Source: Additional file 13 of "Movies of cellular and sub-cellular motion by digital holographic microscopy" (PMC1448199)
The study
The authors record holograms of unstained microbes and cells with a 532 nm pulsed laser and a camera, then compute amplitude and phase images from each hologram, refocusing numerically. Phase reports optical path length, from which an optical thickness profile is obtained.

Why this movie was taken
It is one of five versions (hologram, amplitude, phase, unwrapped phase, 3D profile) of one time-lapse of living mouse-embryo fibroblasts (3T3), made to try the method on living cells. No treatment or fluorescent marker is described. This version is a single panel: a tilted 3D pseudocolour surface of the unwrapped phase, in which both height and colour represent optical thickness. The colour bar is in microns: blue lowest, through grey and yellow (about 0.2 to 0.3) and green (about 0.3 to 0.6) to dark purple (up to 1.0). The field is 170 × 170 µm. The file has 4 selected frames; the time between them is not stated and no clock is printed.

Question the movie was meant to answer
What, if anything, changes in the position, shape and optical thickness of the living fibroblasts over time, and where in the field?

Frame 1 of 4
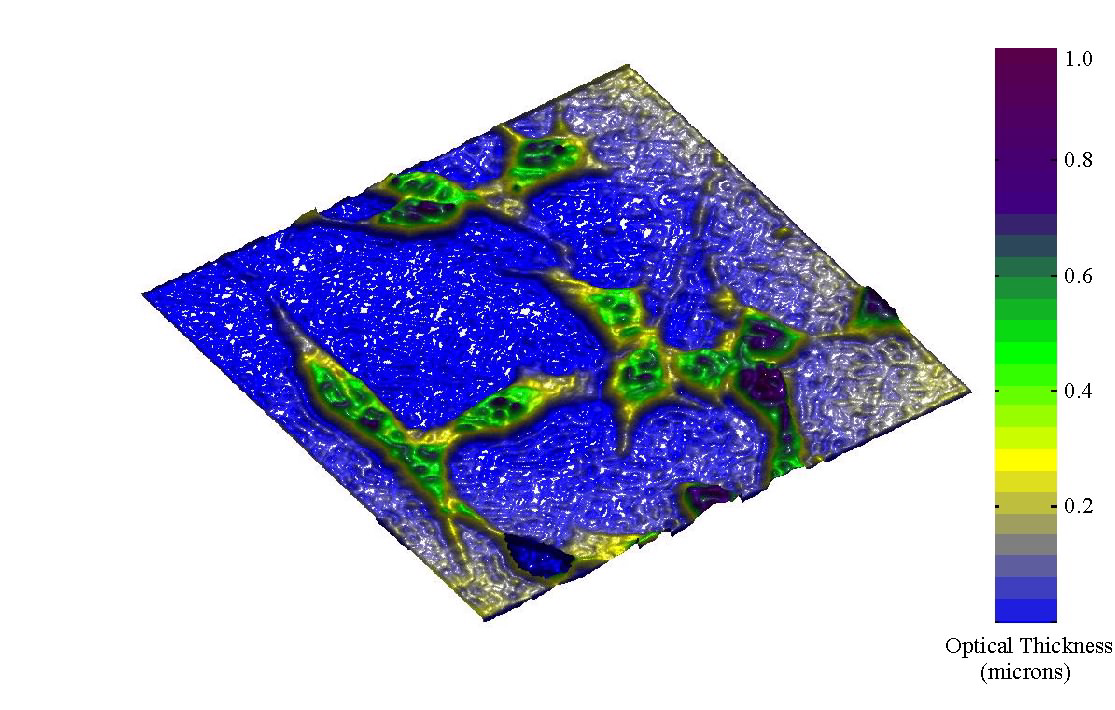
These are living 3T3 fibroblasts, adherent cells that normally crawl by pushing out actin-driven protrusions, gripping the substrate through integrin adhesions and pulling the rear in with actomyosin. Unstained, they delay light according to their physical thickness and how far their refractive index, set largely by protein concentration, exceeds the medium's. Optical thickness therefore tracks dry mass per area rather than height alone, and the series asks whether the cells move, reshape or redistribute that mass.

At the start the culture is sparse and spread. Most cell bodies reach about 0.3–0.6 µm and taper into processes of roughly 0.1–0.3 µm, as expected when the nucleus and surrounding cytoplasm sit centrally and the periphery flattens. Small denser spots within several bodies are probably nucleoli, which holography resolves as optically dense bodies in other unstained cells (PMC11169520). Elongated cells join in a branched chain on one side of a large cell-free area, and a cluster touches through short bridges on the other. Within that cluster, one compact cell reaches about 0.85–0.9 µm; it may be less spread or rounding, though one frame cannot tell whether it is preparing to divide. Bare substrate reads near zero in the cell-free area but about 0.1–0.15 µm beside the cluster, so a tilted phase baseline adds a little to the cluster cells.

The sharp-edged pit beside the chain at the field border is probably a phase-unwrapping error, not a thin cell. Direction of migration cannot yet be judged.

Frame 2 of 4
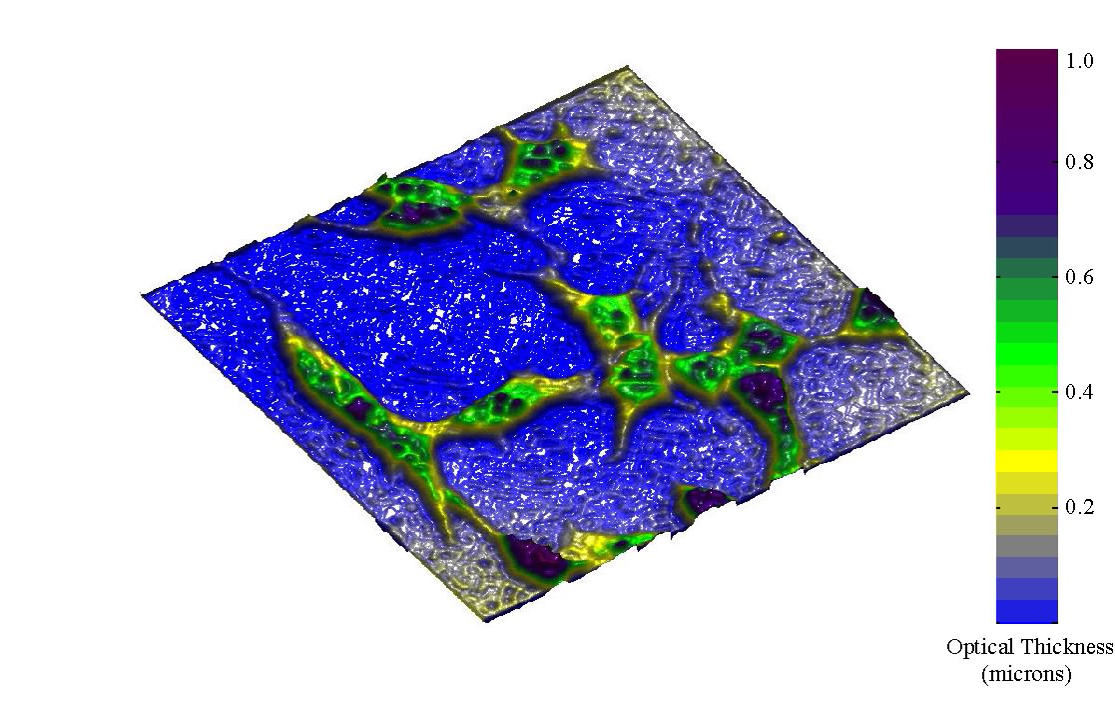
The long fibroblast bordering the cell-free area is advancing along its own axis. Its body and dense interior spot shift about 8 µm toward the leading end, and a thin process now runs at least 20 µm beyond the former tip, out of the field, so its true end is no longer in view. A faint, separate trace already lay ahead of the tip, so part of this may be a thin strand becoming thicker rather than wholly new growth. At the opposite end, the fork is towed several µm with the body and its free branch recedes by about 11 µm, while the attached branch lengthens slightly toward its neighbour. This fits mesenchymal crawling: probably actin polymerisation and new adhesions extend the front, while actomyosin contraction and adhesion release draw in the unattached process. That process may belong to the adjoining cell, and the unknown interval prevents a speed estimate.

The cell bridging the chain to the central pair puts out a small spur, and the contact between the two central cells thickens. In the pair at the far border, the part of one cell above 0.7 µm roughly doubles in area, suggesting modest compaction or overlap with its neighbour rather than growth. The compact cell in the cluster stays spread into its process, so rounding for division gains no support.

The former pit now reads near 0.9 µm within the same outline, so an unwrapping error over a thick cell is very likely. One serrated edge remains, so the new value is not fully reliable either.

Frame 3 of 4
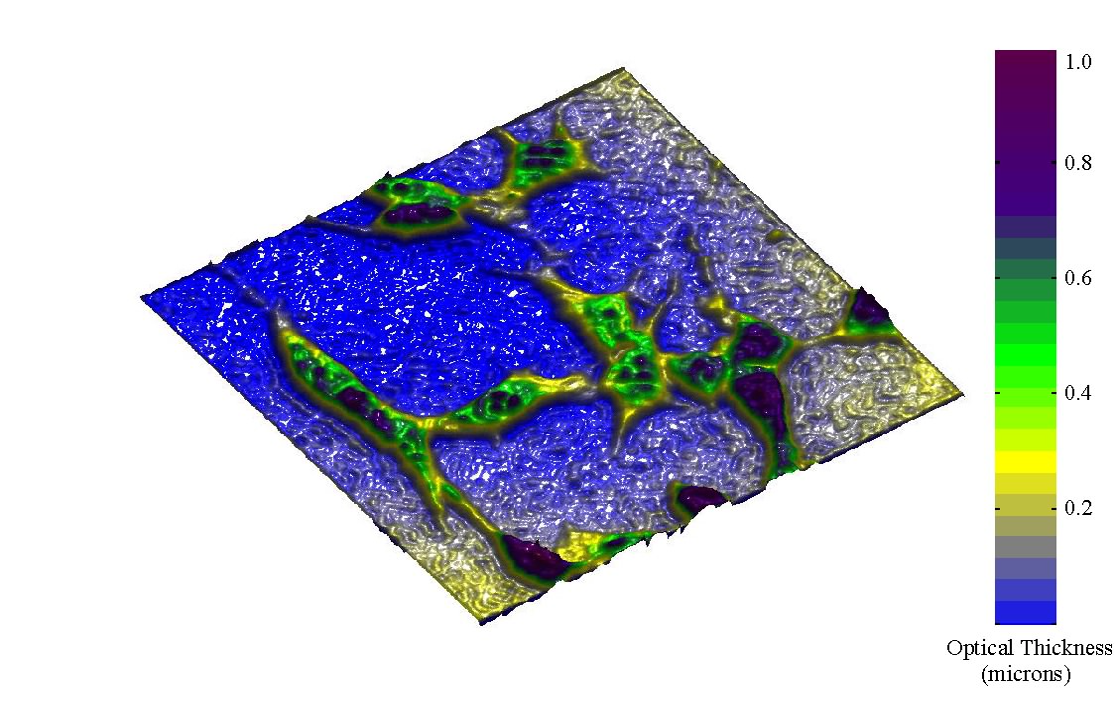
The fibroblasts mostly hold their positions and contacts, and the long cell beside the cell-free area keeps advancing at about half the previous step. Its body and dense interior spot shift about 4 µm toward the leading process, whose end lies outside the field and cannot be followed; a short side prong now stands near the base of that process. The free branch at the opposite end thins and withdraws: its well-raised part draws back roughly 10 µm, leaving only a faint remnant toward the former tip, while the attached branch stretches a little longer. This is consistent with crawling in which actomyosin pulls the rear in as its adhesions give way, a step known to be needed for rear retraction in other migrating cells (PMC7463699). The unknown interval prevents comparing speeds.

Cells across the field appear to gain mass. Two cluster neighbours now exceed about 0.7 µm over much of their bodies, in one of them the thick region spreads down its process, and the long cell's dense interior also enlarges. Yet the cell-free substrate beside the cluster and the long cell rises by about 0.04 µm, and most cells rise by a similar amount, so a drifting phase baseline explains much of this gain. Their outlines barely change, giving no evidence of growth or rounding. The bridge between the two central cells thickens by more, about 0.1 µm, so a strengthening contact there is more credible.

The thick cell at the far border becomes more uniformly dense too. The adjacent substrate sits at the bottom of the scale, where a rise of 0.04 µm would not show, so its further compaction or overlap remains unproven.

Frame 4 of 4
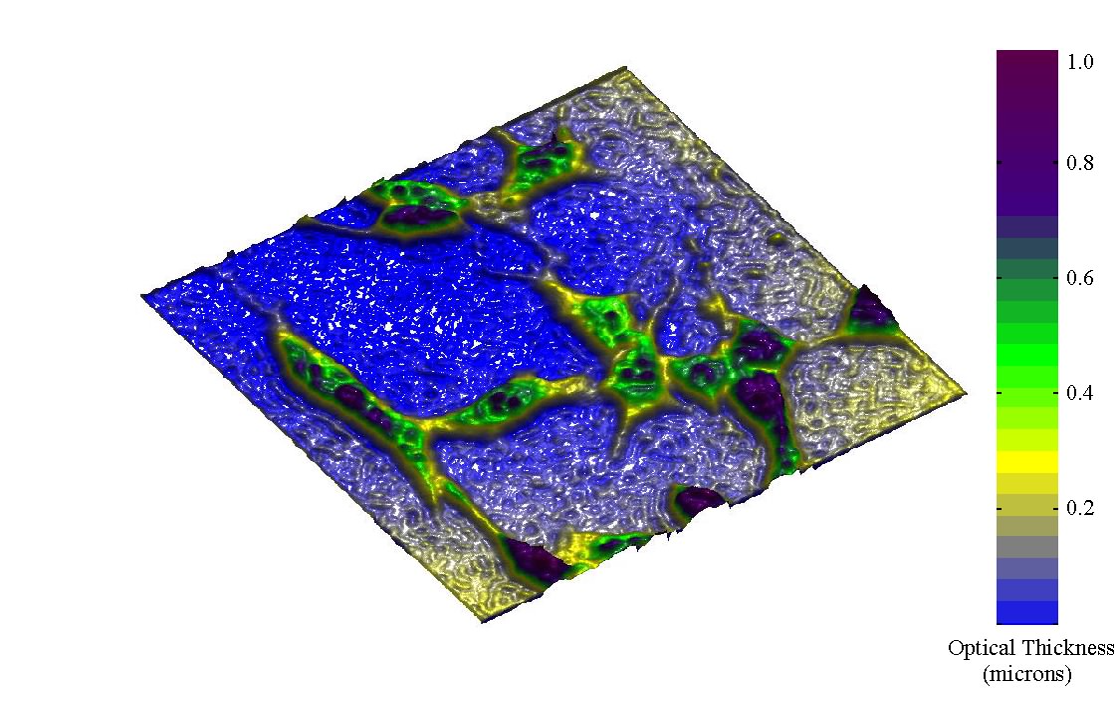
The fibroblasts keep crawling only locally. The clearest movement is at the fork in the chain, where the faint remnant of the free branch is lost and its tip draws back again, roughly 5–10 µm, while its sister stays taut and attached to the next cell. The long cell's body and dense spots creep only about 1–2 µm this time. Its leading process still runs out of the field, so the behaviour of its tip is unknown and rear retraction cannot be compared with advance of the front. The retraction is probably actomyosin contraction after adhesions release. The small spur beneath the cell bridging the chain to the central pair also disappears, consistent with withdrawal of a weakly anchored protrusion.

Optical thickness largely holds. The cluster, far-border and long cells keep most of their earlier rise, apart from small changes of about 0.02–0.03 µm in either direction, and the nearby substrate also stays raised. Mass may have redistributed, but shifts this small fit phase fluctuation as well. Over the series, bodies and contacts largely persist while free processes extend and retract; no cell visibly divides or detaches.

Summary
Fibroblasts crawl by extending actin-driven protrusions, gripping the substrate through adhesions and pulling in the rear with actomyosin; this molecular account comes from other work, since nothing here is labelled. Optical thickness reports mainly dry mass per area. No clock is printed, so times are frame numbers only.

In frame 1, spread cells form a chain beside a cell-free area, with a touching cluster opposite. Between frames 1 and 2 the long chain cell's leading process comes to reach at least 20 µm beyond its former tip and runs out of the field, so its end is not seen again. Its dense interior spot moves about 8, 4 and then 2 µm in the three intervals. At the chain's other end, the free fork branch recedes in every interval, by roughly 20–25 µm overall, partly because the fork itself is towed along with the body, while its sister stays attached to a thick neighbour and lengthens by several µm.

Other bodies and contacts largely persist; the contact between the two central cells thickens by frame 3, and a small spur on the bridging cell appears in frame 2 and is gone in frame 4. Most cells read thicker by frame 3 and largely stay so in frame 4. No division, detachment or rounding is visible.

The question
The movie answers this partly. Position and shape change clearly in the chain beside the cell-free area: its leading process extends and its body shifts, mainly in frames 1 to 2 and then by smaller steps, and the free fork branch retracts through frames 2, 3 and 4. The cluster and far-border cells mostly keep their places.

Optical thickness is less certain. Cells across the field read higher by frame 3, but bare substrate near the cluster and the long cell rises too, by about 0.04 µm, and both largely hold in frame 4. Baseline drift or phase error could explain much of this. The border cell's large jump between frames 1 and 2 is very likely an unwrapping correction, still imperfect along one edge. Without times, no speeds follow.

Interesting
First, the long cell's body advances in shrinking steps, about 14 µm in all, while the free branch's tip at the other end recedes further, roughly 20–25 µm. The branch therefore shortens as well as being towed, which could mean that its adhesions release and it contracts into the body. Confidence is moderate for the movements and low that both ends belong to one cell; whether the front slows is unknown because its tip leaves the field. A membrane label with timed imaging of a wider field, with and without myosin II inhibition, would test it.

Second, one fork branch retracts while its attached sister persists and lengthens, so contact with a neighbour may stabilise a process. Confidence in the difference is high, but in its cause low, because substrate adhesion could also explain it. Cadherin and paxillin reporters, or laser-cutting the attached branch, would separate these.

Third, many bodies contain several dense spots, and in the long cell a prominent one travels with the body. They may be nucleoli within a nucleus being pulled forward; holography has resolved nucleoli in other unstained cells (PMC11169520). Confidence is moderate for the movement and low for identity, since phase noise could alter the spots. DNA and nucleolar markers imaged alongside phase would identify them, and disrupting nuclear–cytoskeletal links would test the pulling.

